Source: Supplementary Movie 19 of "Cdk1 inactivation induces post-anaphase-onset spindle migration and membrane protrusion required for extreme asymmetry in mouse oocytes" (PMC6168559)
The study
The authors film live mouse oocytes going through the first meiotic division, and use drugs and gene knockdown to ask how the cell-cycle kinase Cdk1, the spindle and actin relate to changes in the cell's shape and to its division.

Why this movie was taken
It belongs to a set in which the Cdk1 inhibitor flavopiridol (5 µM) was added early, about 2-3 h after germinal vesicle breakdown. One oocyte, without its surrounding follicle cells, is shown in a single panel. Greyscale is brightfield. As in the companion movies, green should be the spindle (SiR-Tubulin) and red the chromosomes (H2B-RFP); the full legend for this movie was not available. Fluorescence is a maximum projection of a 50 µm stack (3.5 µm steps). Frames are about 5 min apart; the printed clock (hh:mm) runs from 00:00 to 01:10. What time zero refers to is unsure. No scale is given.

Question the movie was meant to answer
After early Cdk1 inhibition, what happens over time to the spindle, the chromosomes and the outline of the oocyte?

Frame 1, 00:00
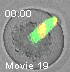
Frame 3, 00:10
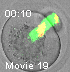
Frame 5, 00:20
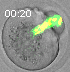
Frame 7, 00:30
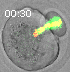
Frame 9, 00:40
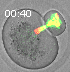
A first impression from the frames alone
A minority of chromosomes at the outer pole may be enough to start polar-body protrusion. Seen: the first bulge and the dome form directly over the small polar chromosome group, while most chromatin stays mid-spindle, well below the cortex, until about 00:15. Stray chromatin lies at the outer pole only; none sits at the inner pole. Established: chromatin can induce cortical polarity in mouse oocytes, through a Ran-GTP signal, in a distance-dependent way. Inference: the misplaced group, rather than the plate or the spindle pole itself, may bring the signal to the cortex, so a congression error would help trigger protrusion once Cdk1 activity is lowered. The spindle pole alone, or migration that finished earlier, could explain it equally well.

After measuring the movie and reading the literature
Polar-body bulge does not need pole chromosomes
In this drug-treated mouse egg cell a few stray chromosomes do sit under the first bulge, but in three of three comparable cells the surface began to bulge over a chromosome-free spindle end, so the stray group is not required, although whether it helps was not tested.

First, the decisive experiment is missing: nobody removed the stray chromosomes, and a shallow bulge already exists in the first frame. Movie 19 cannot show what came first, and the stray group occupies the same place as the spindle pole.

What is seen is real. In this one oocyte about a quarter of the chromatin, by projected area, sits at the cortical spindle pole, while the rest lies mid-spindle, on average 0.28 oocyte diameters deep. The paper's unmerged red channel shows the same group, and the dome rises over that pole.

Sister movies separate pole from chromosomes. In three of three comparable flavopiridol oocytes the surface begins to deform over a pole without chromosomes. In Movie 10 the chromosomes are mid-spindle as the bulge appears within 25-35 minutes. In Movie 12, with proteasome activity blocked too, the membrane outpockets within ten minutes over chromosomes a mean of 0.30 diameters deep. In Movie 20, given the same early treatment, the stray chromosome is at the inner pole but the outer side deforms, with the authors' first arrowhead at 00:10. Movie 20 is the weakest case: by its sharp dome at 00:35-00:40 the main plate has neared the cortex.

Chromosomes near the surface without a spindle did not make a dome. In Movie 16 the whole set comes within 0.07-0.11 diameters and the outline stays round in the frames viewed, including each of the first 24. Movie 18 is less clean: near 01:35-01:45, with only a spindle remnant, the cortex beside the nearer chromatin mass briefly darkens and bends, then relaxes. With the paper's three transient chromosome-only bulges among 16 nocodazole oocytes, this suggests that chromatin may affect the cortex weakly.

The authors' counts point the same way: no sustained protrusion from chromosomes alone under flavopiridol (21 of 21) or after early spindle collapse (29 of 29), protrusion with an intact spindle (4 of 4), and regression after later collapse (4 of 4). Cortical metaphase spindles without Cdk1 inhibition do not protrude either.

So the stray group is not required. That it rides passively on the advancing pole is inference, at about 82%. A modest boost through known Ran and Cdc42 signalling remains possible, as does a longer-range cue from the main chromatin mass, since no movie opened has a spindle without chromosomes. What remains beyond the paper is only the unremarked alignment defect in its own figure.

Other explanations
(a) The polar group is the necessary trigger: about 2%. For: co-location. Against: 3 of 3 oocytes protrude without one.
(b) Not needed, but a local Ran/Cdc42 cue from the group speeds or enlarges this dome: about 12%. For: chromatin-induced cortical change is known, 3 of 16 transient chromosome-only bulges, the brief cortical change in Movie 18. Against: no measured advantage; first-polar-body emission tolerated Cdc42 inhibition. Test missing: matched timing with and without the group.
(c) The group is an early anaphase set rather than a congression error: about 3%. Against: about a quarter of the chromatin, no matching inner group in frames 1-3, treatment before proteolysis.
(d) Overlay or threshold artefact: below 1%.
(e) The main chromatin mass, 0.2-0.3 D deep, gives a permissive signal: compatible with the best explanation and untested, since no movie opened has a spindle without chromosomes.

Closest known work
NEAREST: PMC6168559 (source, opened). Same movie; concludes that a force transmitted through the spindle, not chromosomes alone, makes the protrusion. Left as new: only the unremarked stray group and the note that 3 of 3 comparable movies begin to protrude without one; that is a re-reading of published data, not a new result.
PMC3690527 (opened, passages): Ran-GTP-dependent Cdc42 cap over meiotic chromosomes, required for second but apparently dispensable for first polar-body emission. Same: chromatin acts on cortex at a distance. Differs: no stray subset, no flavopiridol.
PMC3179692 (opened, passages): in MII eggs chromosomes or DNA beads induce an actomyosin cap, and cap protrusion persists in nocodazole. Differs: meiosis II, spindle not needed.
PMC2746308 (opened, passages): sperm chromatin raises a cortical cone that becomes a polar body only with a spindle. Differs: fertilised or ICSI MII eggs.
PMC8448345 (search result only, not opened): RhoA and Cdc42 forces in MII oocytes.

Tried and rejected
Automatic protrusion height from outermost brightfield edges was rejected: it locked onto halos in Movies 12, 19 and 20, and the body-circle fit failed on later constricted frames. Only early-frame distances and axis fractions were used; bulge onset was judged by eye. A first group-area script failed on an empty threshold and was rerun. Onset timing could not be compared between oocytes: drug-to-imaging delay is not visible and Movie 19 starts with the bulge present. A search for chromosome-only cortical effects went partly against my reading: none in Movie 16, but a brief dome-less cortical change in Movie 18. No paper on stray chromosome subsets starting first-polar-body protrusion surfaced.

